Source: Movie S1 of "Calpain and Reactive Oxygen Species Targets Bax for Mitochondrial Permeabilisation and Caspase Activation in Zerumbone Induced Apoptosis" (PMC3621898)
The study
The authors use live-cell fluorescent probes in cultured human cancer cell lines to follow how cells respond to zerumbone, a compound from the ginger Zingiber zerumbet.

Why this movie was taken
It follows mitochondrial membrane potential in Ovcar 8 cells treated with 50 µM zerumbone. The cells carry a caspase sensor (ECFP-DEVD-EYFP), but this movie shows only the red TMRM channel; the sensor ratio from the same experiment is in a companion movie. TMRM is a dye that collects in mitochondria according to their membrane potential; weaker or diffuse red signal is read as lower potential. Single panel, widefield microscope with a stage incubator (37°C, 5% CO2). Imaging began after 24 h of drug, so the printed clock (h:min:s, about 0:00 to 9:25) appears to count from the start of imaging. The stated interval is 5 min, but the file has only 35 frames, so the spacing between frames may be longer. Scale bar 50 µm. No untreated control is shown.

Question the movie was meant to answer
Does the TMRM signal in individual treated cells change over the recording, and if so, when and how?

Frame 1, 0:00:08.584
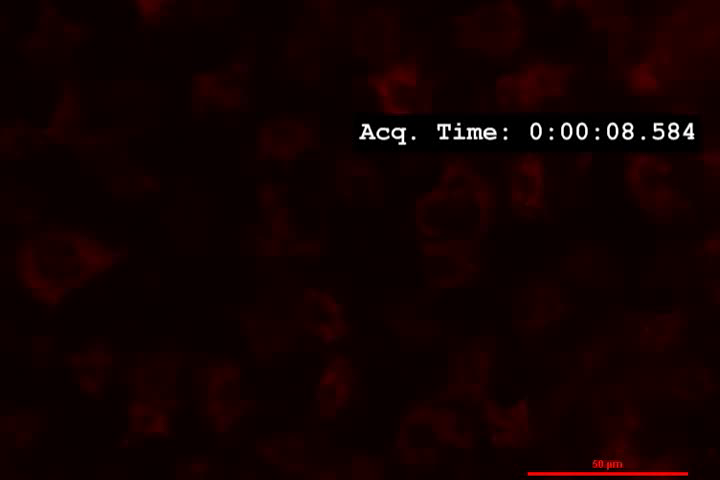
Ovcar 8 ovarian cancer cells keep their mitochondria polarised by pumping protons out across the inner membrane through the respiratory chain, and the resulting voltage, negative inside, drives ATP synthesis and protein import. TMRM is a permeant cation that follows this voltage into the matrix, so cells that hold their potential concentrate the dye in the cytoplasm, and cells that lose it release the dye and dim. In apoptosis generally, permeabilisation of the outer membrane releases cytochrome c, which activates caspases, and potential often falls around that step. Zerumbone is an electrophile, known from other work to react with thiols such as glutathione, so oxidative stress is one plausible route to mitochondrial damage here.

After 24 h of drug, many cells still hold some potential: TMRM forms rings or crescents around dark nuclei, as expected of perinuclear mitochondria, and at least one cell keeps a spread, tapered shape. Retention is uneven, with a few bright cells among many faint ones. The faint cells may already be partly depolarised, but differences in dye loading, mitochondrial mass or focus could look the same, and without an untreated control the low overall signal cannot be attributed to zerumbone. Each cell's own later change is therefore the useful measure.

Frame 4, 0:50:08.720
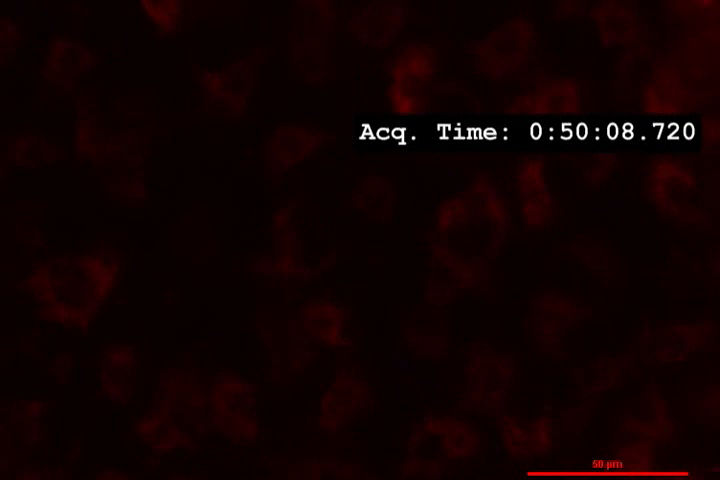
Over these 50 minutes, the cells that began with a clear TMRM signal largely hold their mitochondrial potential. Proton pumping in them evidently still keeps pace with proton leak and ATP synthesis. The brightest cell keeps a strong crescent beside its nucleus, and the large cell that was tapered at the start keeps its perinuclear ring, though its outline is now blunter and its signal patchier. That probably reflects mitochondria being redistributed as the cell changes shape, since a collapse would let the dye spread out and leave.

A few cells dim slightly while some faint rings become easier to see, which fits small focus changes better than a shared fall in potential. Most cells shift the same way by about 5 µm, which is probably stage drift, but individual cells depart from this by a few micrometres, so some also slide or change shape within the sheet. In apoptosis generally, a cell can lose most of its potential within minutes to an hour once the outer membrane is permeabilised; no cell here clearly does so. After a day of drug, any depolarisation in this interval is therefore neither abrupt nor synchronous.

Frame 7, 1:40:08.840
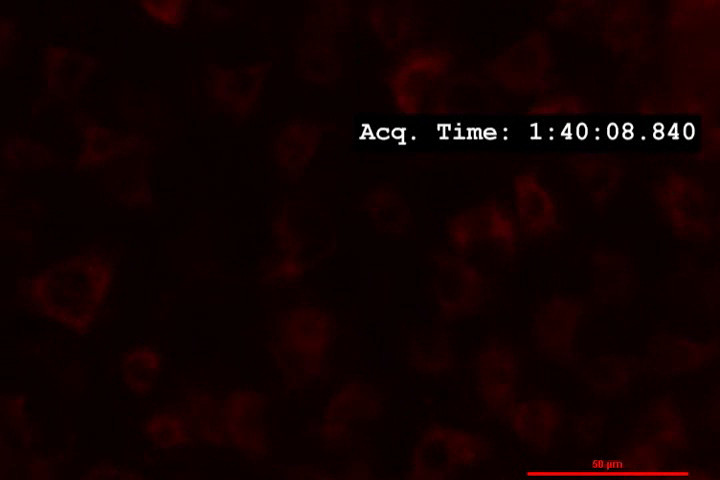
The cells still maintain mitochondrial potential, but some are moving and reorganising the mitochondria that carry it. The clearest case is a large cell that keeps a broad perinuclear ring until about 1:05. By 1:20 the ring has given way to an arch with two brighter clusters, and this arrangement persists at 1:40. TMRM has become locally concentrated, which argues against wholesale depolarisation; the mitochondria probably gathered on one side as the cell retracted. The fainter ring below it was already there at the start and lies outside the compact outline this cell shows in the companion caspase-sensor recording, so it most likely belongs to a neighbour.

The slim neighbour now shows a clear ring around its nucleus, and the brightest cell keeps its crescent. A small ringed cell and a more diffusely stained one shift in opposite directions, so the cells themselves are moving or changing shape. Small brightness differences could reflect this or focus. No cell shows a convincing, sustained loss of potential so far.

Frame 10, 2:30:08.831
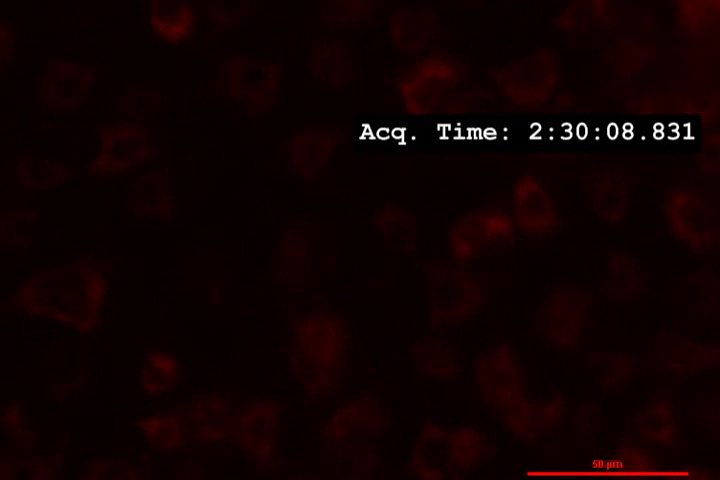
One cell is losing its mitochondrial potential while its neighbours hold theirs. This irregular cell, lying just above an elongated, diffusely stained one, keeps patchy TMRM with a brighter cluster at one end through 2:10, but by 2:30 only a faint, even haze remains. In the companion caspase-sensor recording of this field, the same cell first shows a raised ratio at 2:30 while it is still spread out, so detachment or lifting out of focus does not explain the loss. Depolarisation and caspase activation fall within the same 20 minutes, too close to order here. That suits outer-membrane permeabilisation, which in other systems releases cytochrome c to activate caspases, with TMRM leaving the matrix and then the cell. The elongated neighbour does not dim with it, so a general loss of dye or field-wide focus shift is unlikely.

Elsewhere, potential is largely maintained: the two-cluster cell becomes more compact but stays bright, and its slim neighbour keeps its ring. A large triangular cell's ring becomes broader and fainter, probably because its mitochondria spread out as it flattens, though mild depolarisation is possible. Any losses therefore remain cell by cell.

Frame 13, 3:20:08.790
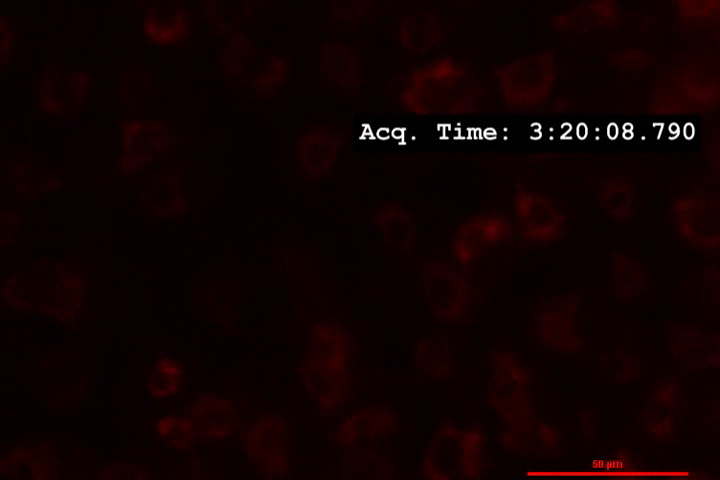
The irregular cell that faded by 2:30 has not recovered its potential: only a weak haze remains at 2:45 and 3:00, and almost nothing by 3:20. The companion caspase-sensor recording shows that it is still present, shrunken into a compact body with a high caspase ratio, so TMRM has left a dying cell that stayed in the field. The elongated cell just below keeps its TMRM, which even resolves into clearer perinuclear patches, so the loss still looks confined to one cell.

The large triangular cell fades more slowly, to a thin outline by 3:20, while its caspase ratio remains low. Continued flattening could thin its mitochondrial layer, but gradual depolarisation, perhaps from failing respiration or rising proton leak, is now more plausible than before.

Most other cells remain polarised and some are still remodelling. The slim neighbour broadens into an angular shape with TMRM clusters around its nucleus, so its mitochondria are probably redistributing as it spreads. The adjacent two-cluster cell stays bright.

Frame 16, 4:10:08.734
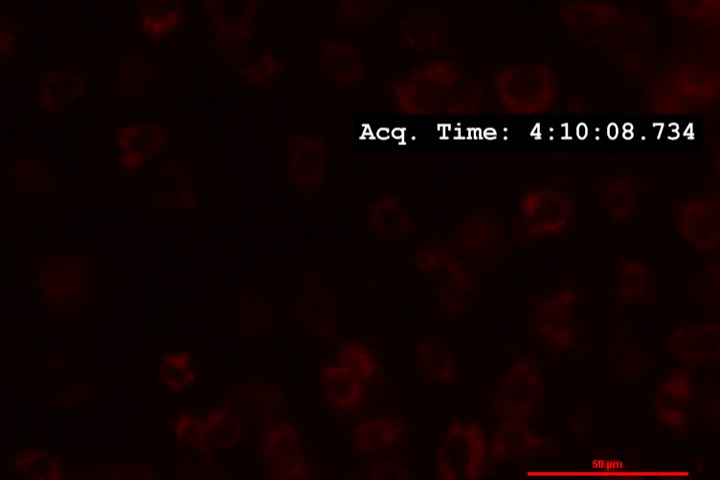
A second cell abruptly loses its concentrated TMRM, and so its mitochondrial potential. The two-cluster cell holds both bright clusters through 3:50, but by 4:10 only a dim, rounded haze remains. Its angular neighbour keeps a bright perinuclear ring, which argues against a field-wide cause. The companion caspase-sensor recording shows a low ratio in this cell at 3:50 and a high one at 4:10. After hours of stable signal, both changes within 20 minutes suit switch-like outer-membrane permeabilisation, with TMRM spreading through the rounding cell as it leaks away.

The large triangular cell loses its outline by 3:50, when its caspase ratio is first raised, and is a compact, diffuse haze at 4:10 as it rounds up. Its TMRM had been thinning for more than an hour at a low ratio, so partial depolarisation probably preceded caspase activation, although flattening may have contributed.

The initially brightest cell also begins to fade, again at a low ratio. Just below the faded irregular cell, a very faint ring belongs to a neighbour and is no recovery. The elongated structure below draws its mitochondria into brighter, more compact rings, so it remains polarised.

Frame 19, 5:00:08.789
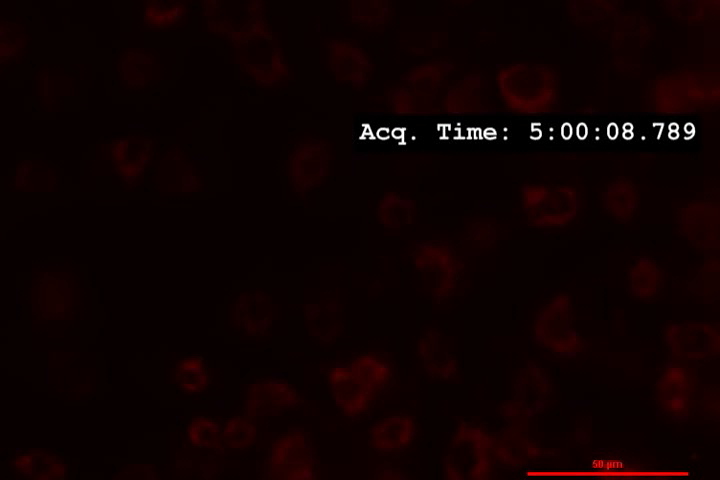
The sudden loss in the two-cluster cell is lasting: its rounded haze has not regained any mitochondrial pattern and is weaker still by 5:00. That suits TMRM leaving the matrix quickly and then leaking out of the cell, while the angular neighbour holds its potential in a bright perinuclear ring. The formerly triangular cell's haze also fades, again without recovery. In the companion caspase-sensor recording both are compact bodies with high ratios, some splitting in two.

Potential is falling more gradually elsewhere. A ringed cell toward the upper-left edge dims stepwise to almost nothing, and the initially brightest cell thins to a weak arch. Their caspase ratios stay low, so slow respiratory failure or growing proton leak is more likely than abrupt permeabilisation, though flattening remains possible. By contrast, the right-hand neighbour of the initially brightest cell, moderate at the start, now has one of the strongest rings in the field.

Other cells stay polarised and keep remodelling. One near the top opens a compact cluster into a wide ring, probably by spreading. A faint cell below and left of the paired rings gains a crescent, so mitochondrial redistribution or focus can also raise TMRM.

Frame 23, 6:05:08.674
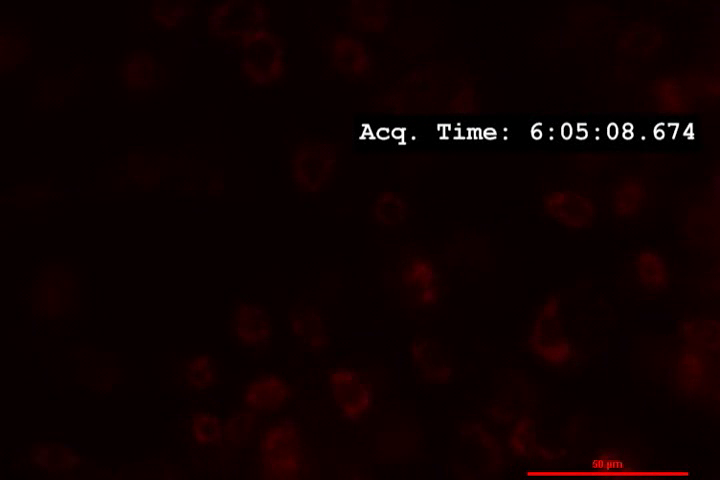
Mitochondrial potential is now failing in several more cells, each at its own time. The right-hand neighbour of the initially brightest cell, which had gained TMRM for hours, goes from a strong ring at 5:00 to a faint haze by 5:15 and does not recover. It shows no detectable sensor in the companion caspase recording, so collapse is likely but detachment cannot be excluded.

One lobe of the double-ringed structure below the faded irregular cell loses its ring between 5:15 and 5:30, while the other keeps a bright one; a ringed cell just below and to its right holds until 5:50, then blurs to a weak haze by 6:05. In each, the companion recording first shows a raised caspase ratio in that same frame. The lobes were therefore two touching cells, and these abrupt falls accompany caspase activation, as expected after outer-membrane permeabilisation.

Other cells decline with the caspase ratio still low. A small ringed cell at the upper left fades to a trace by 5:50, the initially brightest cell continues into a haze, and the angular cell rounds into an oval and dims. Others still retain TMRM, including one whose arch contracts into bright clusters.

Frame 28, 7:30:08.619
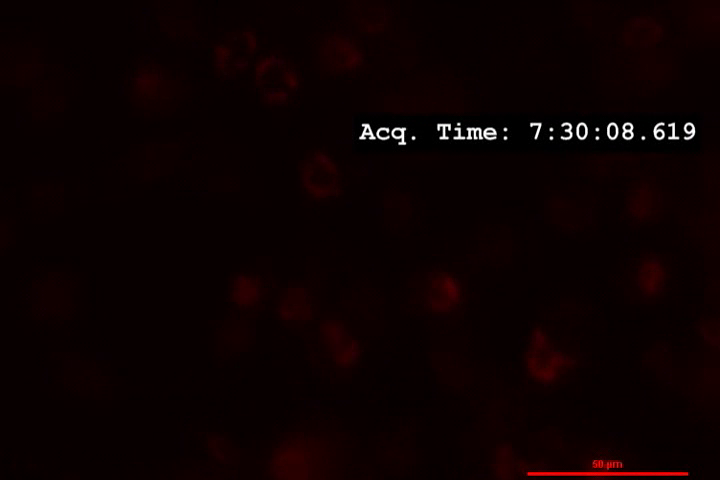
Potential is now failing gradually in several cells without caspase activation, while a few survivors gain TMRM. The rounded angular cell and the small ringed cell below the clock fade over more than an hour into haze by 7:30, yet both still have a low ratio in the companion caspase recording. A spindle-shaped cell at the upper left, whose ring had gone by 5:50, shows a raised ratio only at 7:30. Weakening respiration or growing proton leak could deplete potential this far ahead of caspases. Bleaching alone is excluded: the ring left of the clock and the tall crescent-shaped cell brighten as they contract, probably because compaction stacks their mitochondria.

Near the lower left, the cell sheet pulls apart between 6:20 and 6:40. A bright oval cell vanishes as a gap opens where it lay, so displacement or lifting out of focus explains this at least as well as collapse. The ringed cell that blurred by 6:05 stays dark and now has a high caspase ratio, confirming its depolarisation. The surviving lobe of the double-ringed structure keeps its ring through 7:10, then moves up beside two other cells; by 7:30 it is about 30% dimmer but still patterned.

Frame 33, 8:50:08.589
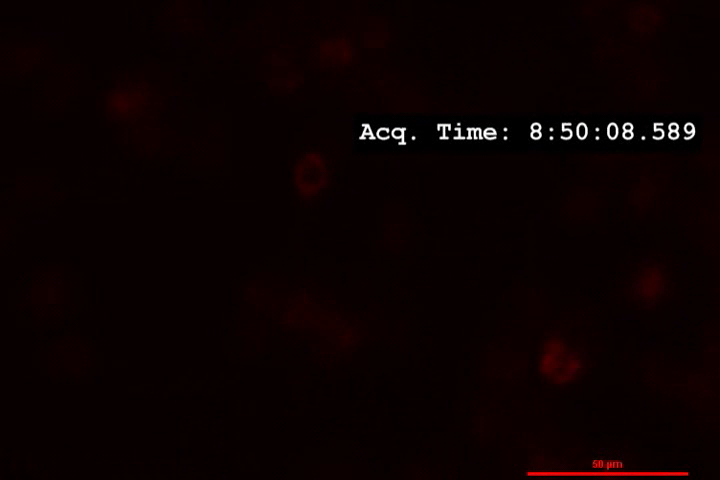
Mitochondrial potential keeps failing one cell at a time, and even touching neighbours fail separately. In the upper ring pair, both cells hold perinuclear TMRM through 8:20. The left one loses its ring by 8:35 and the right by 8:50, and each first shows a raised ratio in the companion caspase recording in that same frame. The oval cell up and left of the contracted crescent-shaped cell stays bright through 8:20 and is nearly dark at 8:35, again as its caspase ratio rises. These abrupt falls suit switch-like permeabilisation and not detachment.

Slow losses follow another order. The small ringed cell and the angular cell below the clock were already reduced to haze when their caspase ratios first rise, at 7:45 and 8:20. Three cells clustered lower down fade over about an hour into a weak haze while their ratios stay low. Failing respiration or proton leak could do this, but the cluster also blurs in the sensor channel, so defocus probably contributes.

The ring left of the clock stays sharp and the compact former crescent-shaped cell brightens further, both at low ratio, so they remain polarised. No lost ring has returned, and few strongly polarised cells remain.

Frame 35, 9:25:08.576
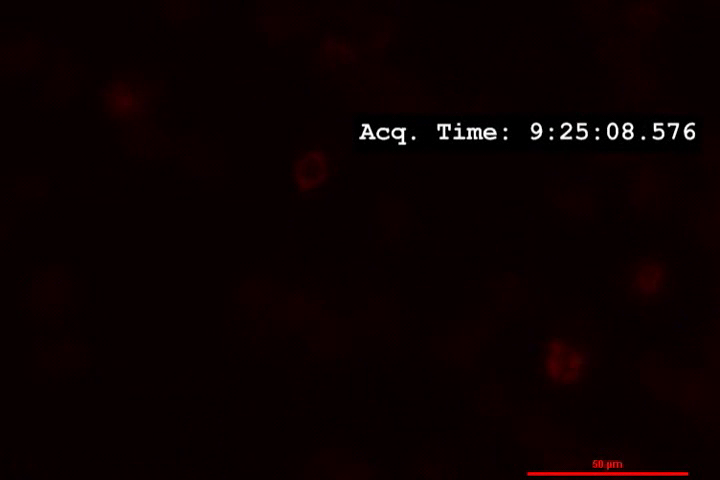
Few cells still hold a strong mitochondrial potential by the end, and none that lost it has clearly regained it. The right cell of the upper pair has no ring left and, in the companion caspase recording, a high ratio by 9:10, so its loss at 8:50 was lasting. A separate cell beside the pair keeps a patchy arch to 9:10, then weakens by 9:25 as its own caspase ratio rises. The three clustered lower cells fade until their haze is barely visible; one shows a raised ratio from 9:10, after its slow TMRM decline, while another remains clearly low.

The cell left of the clock keeps a sharp perinuclear ring, among its brightest of the recording, and the compact former crescent-shaped cell keeps separate TMRM clusters. Both have low caspase ratios and evidently still pump protons. Two other caspase-low cells retain only compact, blurred signal, whose polarisation is unclear.

Across the recording, TMRM falls cell by cell, either within one 15–20 minute step together with caspase activation or over an hour or more ahead of it. This suggests more than one route to mitochondrial failure. Without an untreated control, the share due to zerumbone cannot be measured.

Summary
Ovcar 8 cells hold a mitochondrial membrane potential by pumping protons through the respiratory chain faster than leak and ATP synthesis let them back. TMRM accumulates in the matrix in response to this voltage, so polarised cells show perinuclear rings, crescents or clusters.

After 24 h in zerumbone, many cells still hold some potential at 0:00 and largely keep it for about two hours while moving and rearranging their mitochondria. An irregular cell loses its pattern between 2:10 and 2:30, and the two-cluster cell between 3:50 and 4:10, neither with recovery. Losses then accumulate cell by cell. Some take one 15–20 minute step; others take an hour or more, including in the cell that was brightest at the start. In the companion caspase-sensor recording of the same field, the abrupt losses that can be read coincide with a rise in caspase ratio, whereas several slow losses run their course while the ratio is low. By 9:25 one cell keeps a clear ring and another separate clusters, both at low caspase ratio, while two others hold only compact, blurred signal.

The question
Yes: TMRM falls in individual cells, at different times and in two ways. The clearest sudden losses are at 2:10–2:30, 3:50–4:10, 5:15–5:30, 5:50–6:05 and 8:20–8:35, each in a cell whose caspase ratio rises in the same frame. Another at 5:00–5:15 is in a cell without detectable sensor. A bright oval cell that vanishes at 6:20–6:40 does so as the sheet pulls apart, so it may simply have moved or lifted. Slower fading affects cells at the upper left by 5:00–6:05, two cells below the clock before 7:30 and the lower cluster from 7:30 to 9:25, where defocus also contributes. Surviving cells brighten late in the movie, which excludes bleaching as the sole cause. TMRM alone cannot show caspase activity, and without an untreated control the decline cannot be assigned to zerumbone.

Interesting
1. Some cells gain TMRM: the right-hand neighbour of the initially brightest cell rises to more than twice its early peak by 5:00 before collapsing, and two survivors brighten as they contract. Compaction, dye uptake or focus could do this, as could hyperpolarisation if ATP synthase slows. Confidence in hyperpolarisation is low. Confocal ratio imaging with a potential-insensitive mitochondrial marker, plus oligomycin and FCCP calibration, would test it.

2. Fast losses coincide with caspase activation, while slow ones can precede it: by roughly 1.5 h in the angular cell and a spindle-shaped cell, and about 4 h in a cell at the upper-left edge. I am fairly sure of this order in these cells, but not of the mechanisms; permeabilisation against failing respiration is one guess. Imaging every minute with fluorescent cytochrome c, with and without BAX/BAK deletion, a caspase inhibitor or cyclosporin A, could separate them.

3. Rounding and depolarisation can be uncoupled: the former crescent-shaped cell contracts yet keeps bright, patterned TMRM and a low caspase ratio to 9:25. It may resist the drug or be in an early stage of death. Confidence is good for the uncoupling and low for resistance. Longer tracking with a glutathione sensor and a membrane-integrity dye would help; zerumbone depletes glutathione in colorectal cancer cells (PMC4329011).

